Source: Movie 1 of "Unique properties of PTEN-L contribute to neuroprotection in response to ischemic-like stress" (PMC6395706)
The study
The authors culture primary cortical neurons from conditional PTEN knockout mouse embryos, remove the neurons' own PTEN with Cre delivered by lentivirus, and put back a single PTEN variant at near-normal levels. They then compare how the variants behave under ischemic-like stress (glutamate or oxygen-glucose deprivation).

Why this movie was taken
It follows the long variant, PTEN-L, in living neurons after 9 days in culture. Green is EGFP fused to the C-terminal end of PTEN-L, so it reports where PTEN-L is. Companion movies show the shorter PTEN and a PTEN-L carrying a nuclear import signal. Neurons were treated with 50 µM glutamate and imaged by spinning disk confocal microscopy (60x oil objective) every 10 min for 90 min, which fits the 10 frames here. Single panel, no printed clock or scale bar. Z-stacks at 1 µm steps were taken; whether this is one plane or a projection is not stated.

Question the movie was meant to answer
Where in the neurons is PTEN-L, and does its distribution change over time under glutamate?

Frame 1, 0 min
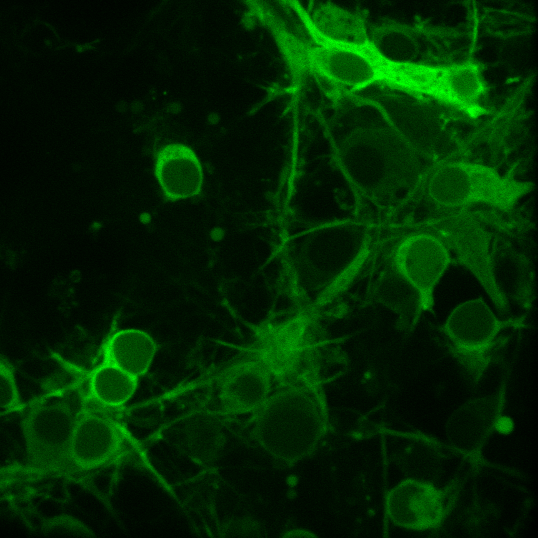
These cortical neurons, nine days in culture, have had their own PTEN removed and now carry only the long variant, PTEN-L, tagged with EGFP. PTEN is a phosphatase that turns the membrane lipid PIP3 back into PIP2, restraining PI3K-Akt survival and growth signalling. PTEN-L adds an N-terminal extension made from an upstream start codon. Glutamate at 50 µM should open NMDA receptors and let in calcium, an excitotoxic stress; in other work, shorter PTEN moves into neuronal nuclei after ischemic injury. The movie asks whether PTEN-L does the same.

At the start, the neurons hold PTEN-L mainly in the cytoplasm. It fills the cell bodies and extends into the neurites, while most nuclei stand out as smooth, dimmer ovals, often ringed by only a thin shell of cytoplasm. The nuclei are not empty, although some of their signal could be blur from cytoplasm above and below. Small dark spots in the brightest cell bodies are probably organelles or vacuoles that exclude the protein. Expression differs widely between cells, so the nuclear-to-cytoplasmic ratio within each neuron is the useful measure. Most cell bodies look intact with processes attached; scattered small labelled spheres are probably fragments of cells that died earlier.

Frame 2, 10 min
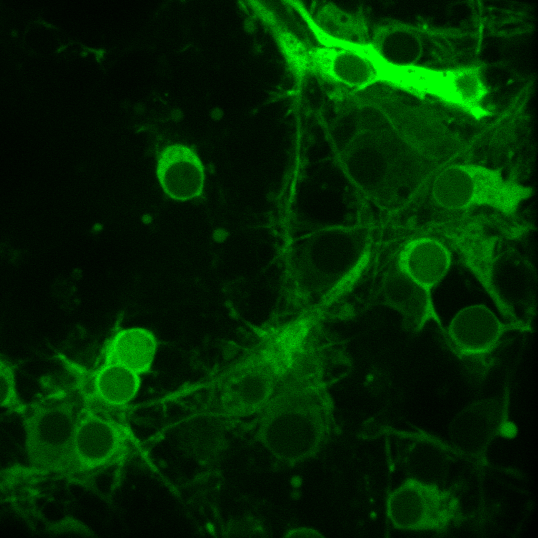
PTEN-L enters the nuclei of the touching round pair within the first ten minutes of glutamate, while most other neurons still exclude it. In the pair's upper cell the nuclear signal roughly doubles, to about 0.8 of the cytoplasm, and in the lower cell it rises by about half. Both nuclei remain encircled by a brighter cytoplasmic rim, so the optical section still crosses them, and entry explains the gain better than a slice through overlying cytoplasm. Faster import or a leakier nuclear envelope would look the same here.

The isolated, thin-rimmed and strongly expressing neurons keep dark nuclei with little change, so the switch is cell by cell rather than population-wide. The neuron at the lower right shows its dim nucleus more clearly than before, and several cytoplasms look brighter. Those changes are probably rounding or a small focus shift, since new synthesis would have to be very fast.

Several nuclei look rounder and slightly smaller, which could be early excitotoxic ion and water stress. Cell bodies remain intact, without obvious widespread neurite beading.

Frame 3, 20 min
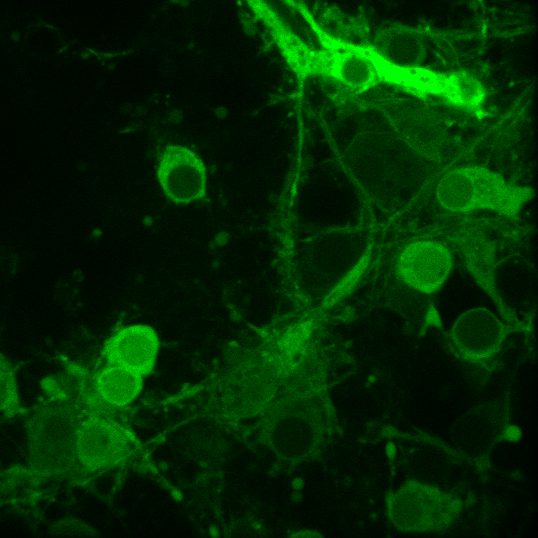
PTEN-L now moves into many nuclei at once, the broadest single step so far. Nuclear signal rises by about 40% in the round and elongated neurons and by about 80% in the neuron just below the touching pair, while that pair's lower cell nearly catches up with its partner. The dim neuron beside the strongly expressing pair also gains nuclear PTEN-L. Most of these nuclei keep a visible outline, so they are still in the section. The touching pair's upper cell has not emptied: its nucleus holds its earlier signal and only looks dimmer because the surrounding cytoplasm has brightened. The isolated, thin-rimmed and dim lower-centre neurons still exclude PTEN-L, so timing differs strongly between cells.

Meanwhile the nuclei of the strongly expressing and dim lower-centre neurons become smaller and rounder, whereas the thin-rimmed neuron's nucleus keeps its size. That contrast within one field favours real nuclear shrinkage over a change of focus.

Neurites begin to fail. A spindle-shaped swelling appears on a process near the lower-right neuron, a process beside the touching pair's neighbour now ends in a bulb, and the round neuron thins to a faint thread above its stub. Excitotoxic ion and water entry with cytoskeletal breakdown would probably do this.

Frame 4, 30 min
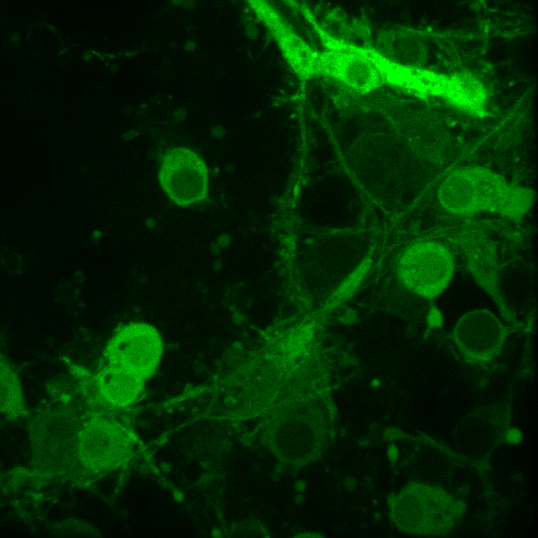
PTEN-L now enters nuclei that had still excluded it. Nuclear signal rises by about 40% in the isolated neuron and in the strongly expressing neuron, and the dim nucleus at the far end of the strongly expressing pair almost disappears into its cytoplasm. The neurons that changed ten minutes earlier, including the round one and the one below the touching pair, hold their new level, so the step is lasting. The dim lower-centre neuron gains only slightly and the thin-rimmed neuron not at all. Neurons thus seem to lose nuclear exclusion one after another, at moments set within each cell. Active import and a leaking envelope both remain possible.

The neurons also show more signs of stress. Each cell of the touching pair now has a distinct PTEN-L-free hole beside its nucleus, outside the nuclear outline in the lower cell, so probably a vacuole or swollen organelle. The elongated neuron's far end and the stub below the round neuron look rounder, consistent with water following ion entry. The round neuron remains joined to that stub by a narrow neck.

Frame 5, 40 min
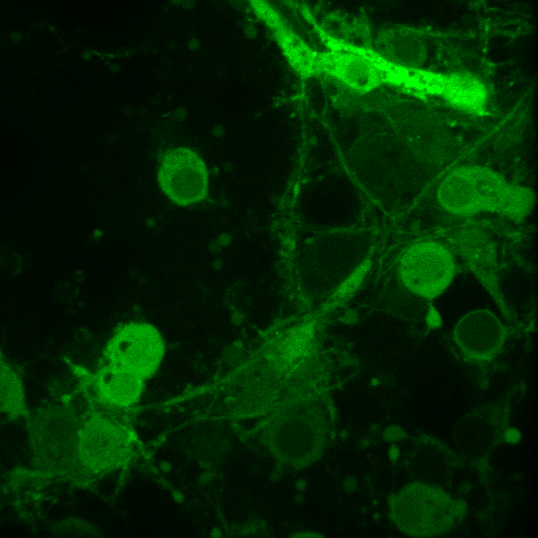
PTEN-L keeps the nuclear foothold it gained earlier, and entry slows to a creep. The isolated, strongly expressing and dim lower-centre nuclei each gain a little more, though they stay dimmer than their cytoplasm. The round and elongated neurons and the neuron below the touching pair hold nuclei at about 0.8 of their cytoplasm. In the touching pair's upper cell the nucleus nearly blends in because the cytoplasm dims around it, and at the far end of the strongly expressing pair the nucleus can no longer be told apart. A fast step followed by a plateau short of equality suggests partial permeability or partial binding in the cytoplasm, although that is a guess. The thin-rimmed neuron still excludes PTEN-L.

The cytoplasm becomes more vacuolated. PTEN-L-free holes are larger or sharper in the strongly expressing pair and the touching pair, and the round neuron shows small distinct ones. They may be mitochondria or ER strained by calcium and water entry, though no organelle marker confirms this. A dark spot inside the strongly expressing neuron's nucleus is different: it is probably the nucleolus, revealed as PTEN-L fills the nucleoplasm around it. The cell bodies retain the tagged protein, which argues against widespread membrane rupture.

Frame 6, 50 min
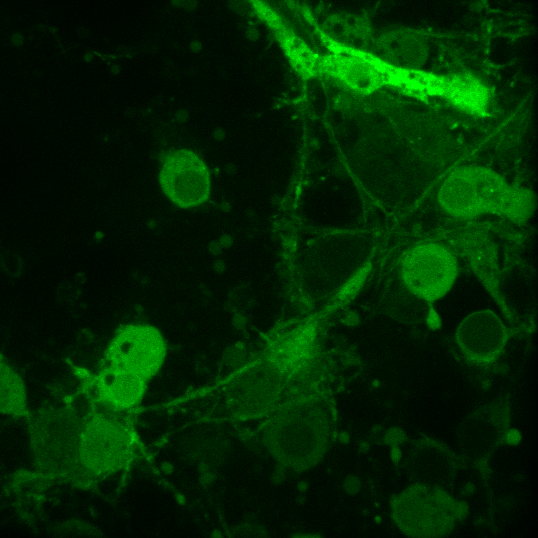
PTEN-L continues to even out slowly between nucleus and cytoplasm. The dim neuron beside the strongly expressing pair shows the clearest change, its nucleus rising to about three quarters of its cytoplasm, and the strongly expressing, isolated and dim lower-centre neurons edge the same way. The round and elongated neurons stay at their plateau, with nuclei still faintly outlined at about 0.8 of the cytoplasm. In several cells part of the change is now cytoplasmic signal falling rather than nuclear signal rising, so entry itself has slowed. The thin-rimmed neuron still has a dark nucleus.

The PTEN-L-free holes persist in the touching pair and the round neuron, and look somewhat more distinct in the strongly expressing pair. Lasting this long, they are more likely real compartments than noise, probably vacuoles or swollen organelles. The spot at the edge of the strongly expressing neuron's nucleus is more likely its nucleolus. In the elongated neuron, a bright punctum stands out inside a PTEN-L-poor, ring-bounded region, possibly a vacuole with trapped material. The soma outlines remain intact while many fine neurites fade and small rounded PTEN-L-bearing bodies sit among them, so the damage is reaching processes before cell bodies.

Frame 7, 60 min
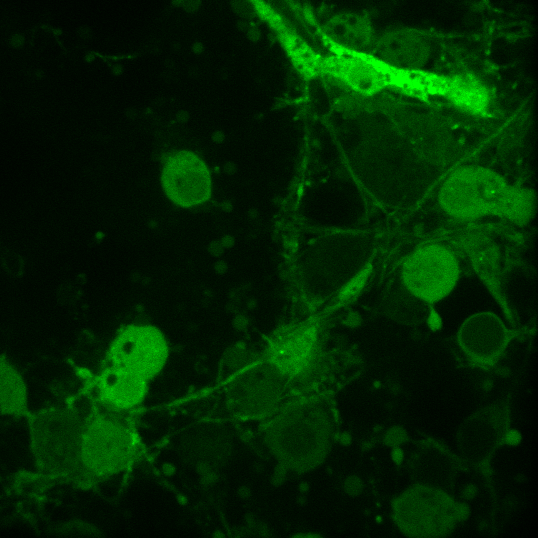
PTEN-L evens out further in several neurons over this interval. The isolated neuron's nucleus goes from about 0.7 to 0.8 of its cytoplasm, the round neuron and the dim neuron beside the strongly expressing pair reach about 0.9, and the touching pair's upper cell becomes uniform. Nuclear signal rises modestly while cytoplasmic signal falls, as expected if protein is redistributing across a barrier that no longer holds it back. This continues the gains of the previous forty minutes, which have not reversed in any of the neurons that made them. Some nuclear outlines remain in view, notably in the strongly expressing and dim lower-centre neurons, so the section still passes through nuclei.

The thin-rimmed neuron is the internal comparison: its nucleus keeps both its size and its darkness in the same field, which makes a general focus shift an unlikely cause of the change elsewhere. The touching pair and strongly expressing neurons keep their larger PTEN-L-free holes, and the elongated neuron keeps its ring-bounded punctum, supporting real compartments. Cell bodies still retain PTEN-L, without visible rupture.

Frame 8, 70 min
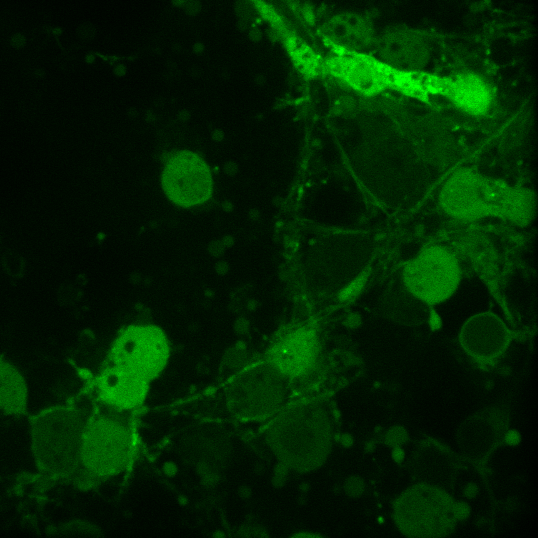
The neurons show more physical strain over this interval, while PTEN-L goes on evening out. In the strongly expressing pair, the far end rounds into a bulb as the stretch behind it narrows, and PTEN-L-free holes there look more numerous or distinct. The elongated neuron's waist also narrows, and the process running from the central neuron toward the touching pair is studded with discrete swellings. Glutamate-driven ion and water entry, with calcium weakening the cytoskeleton, would probably produce such rounding and beading.

Nuclear contrast falls a little further, with the isolated, elongated and round neurons now holding nuclei at about 0.9 of their cytoplasm. Nuclear signal itself barely rises, so most of this step is the cytoplasm dimming, partly through bleaching and partly perhaps through protein spreading into a larger volume. The strongly expressing and dim lower-centre neurons still show outlined nuclei, but these are far less dark than at the start. The thin-rimmed neuron alone among the well-labelled cells keeps strong exclusion. The cell bodies retain PTEN-L, arguing against widespread lysis.

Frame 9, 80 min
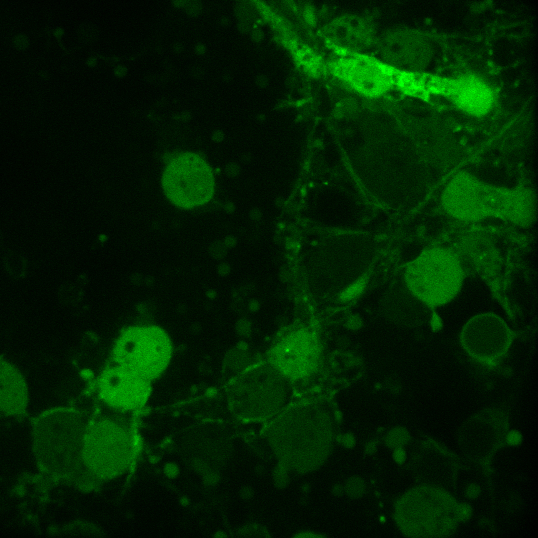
PTEN-L enters the dim lower-centre neuron's nucleus more clearly: its nuclear signal rises by about an eighth and the outline, distinct ten minutes ago, is almost gone. This late step in a cell that had excluded PTEN-L well after its neighbours shows again that the timing is set neuron by neuron. The isolated, elongated and round neurons and the touching pair's lower cell creep closer to uniform, while the strongly expressing neuron's nucleus changes little and keeps its dark, nucleolus-like spot. No nucleus becomes clearly brighter than its cytoplasm, which points to equalisation rather than accumulation. The thin-rimmed neuron still has a dark nucleus.

The strongly expressing pair keeps its rounded bulb, and the stretch behind it remains riddled with PTEN-L-free holes, consistent with sustained vacuolation or organelle swelling. The touching pair's large holes also persist in the positions they held beside the nuclei earlier, so they remain more likely vacuoles than nucleoli. The elongated neuron's ring-bounded region fades. The process from the central neuron looks fainter between its swellings, suggesting continued beading. The cell bodies still retain PTEN-L, without visible lysis.

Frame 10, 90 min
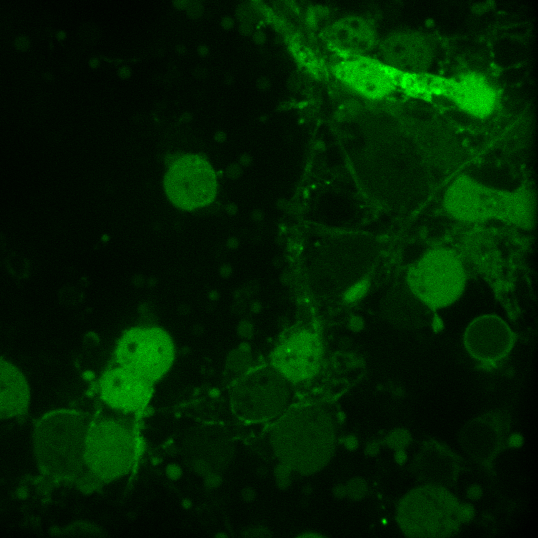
PTEN-L is now spread almost evenly through the nucleus and cytoplasm of most clearly visible neurons. The round and elongated neurons and the touching pair are uniform to within a few percent, and the isolated, dim lower-centre and strongly expressing neurons have nuclei at about 0.9 to 0.95 of their cytoplasm. In the round neuron, a smooth oval, probably the nucleus, sits beside a mottled, hole-bearing crescent of cytoplasm at nearly the same brightness. None shows strong nuclear accumulation, so PTEN-L seems to have lost its nuclear exclusion rather than been concentrated there. Import or a leakier nuclear envelope could both produce this. The thin-rimmed neuron stays at about half, as it was at the start, and a dim neuron near it also keeps a dark nucleus.

In the strongly expressing neuron, a dark spot inside the smooth filled nucleus fits a nucleolus. The larger holes of the touching pair, which formed beside the nuclei, are more likely vacuoles, and those in the stretch before the bulb look cytoplasmic.

Many neurites are fainter or reduced to beads, and the round neuron keeps only a short stub. The cell bodies keep their PTEN-L, so ninety minutes of glutamate has stressed these neurons without visible lysis.

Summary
PTEN-L is a lipid phosphatase that opposes PI3K-Akt signalling. In these neurons, glutamate should load the cells with calcium, sodium and water. At 0 min the neurons hold PTEN-L mainly in cytoplasm and neurites, around dimmer nuclei. Exclusion then fails neuron by neuron: in the touching pair from 10 min, in the round and elongated neurons and several others at 20 min, in the isolated and strongly expressing neurons at 30 min, and last in the dim lower-centre neuron, which gains slowly from 30 min and more clearly at 80 min. Each gain lasts. By 90 min PTEN-L fills most of the clearly visible cell bodies almost evenly.

Many nuclei shrink and round up before or as they fill. The bulb of the strongly expressing pair lies where a dim nucleus was at 0 min, so it is probably that neuron's filled nuclear region. Meanwhile cell bodies round up, holes develop in cytoplasm, and neurites bead, thin and break into fragments. Cell bodies keep their PTEN-L, arguing against widespread rupture.

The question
PTEN-L starts mainly cytoplasmic, and its distribution does change. In the isolated neuron the nuclear-to-cytoplasmic ratio goes from about 0.4 to 0.95, and in the touching pair's upper cell from about 0.5 to 0.84 in ten minutes, then to 1. Nuclear signal rises outright while the field as a whole dims after 20 min, so this is not just cytoplasm fading. Focus is unlikely to explain it, because filling nuclei stay outlined and the thin-rimmed nucleus keeps its size and darkness in the same field. The nuclei equal, rather than clearly exceed, their cytoplasm, which fits equilibration better than strong accumulation.

The companion movies help. Shorter PTEN is already spread through most cell bodies at the start, so the early exclusion is a feature of PTEN-L. When PTEN-L carries a nuclear import signal, several nuclei instead dim and a cytoplasmic shell appears around them. Loss of separation in both directions points toward a weakened nuclear barrier, although reduced import could also empty the latter nuclei. Without an untreated control, the movie cannot show that glutamate caused the change or rule out imaging stress.

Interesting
First, the thin-rimmed neuron keeps its ratio near 0.5 throughout while its neighbours equalise, and a dim neuron near it also keeps a dark nucleus. They may have fewer NMDA receptors, a tighter nuclear envelope, or be a different cell type. I am confident of the difference, not the cause; calcium imaging, NMDA blockade and cell-type staining would test it.

Second, PTEN-L-bearing spheres become more noticeable around the lower-right neurons by 50-90 min, and some knobs stay attached to cell bodies. They could be membrane blebs or neurite fragments that reseal with protein inside, though drifting debris could contribute. I am moderately confident; a membrane dye and faster imaging would show their origin.

Third, nuclear entry often comes as a sharp step within one ten-minute interval, at different times in different cells, followed by a slower approach to equality. A threshold event such as delayed calcium deregulation damaging nuclear pores could do this, as could PTEN-L cleavage, since the C-terminal tag would also report fragments. Nuclear shrinkage precedes the step in the strongly expressing and dim lower-centre neurons, so it may be an earlier sign. This is speculative; calcium imaging, an inert reporter too large for passive entry, a nuclear-envelope marker, calpain inhibition and blots for tagged fragments would discriminate.

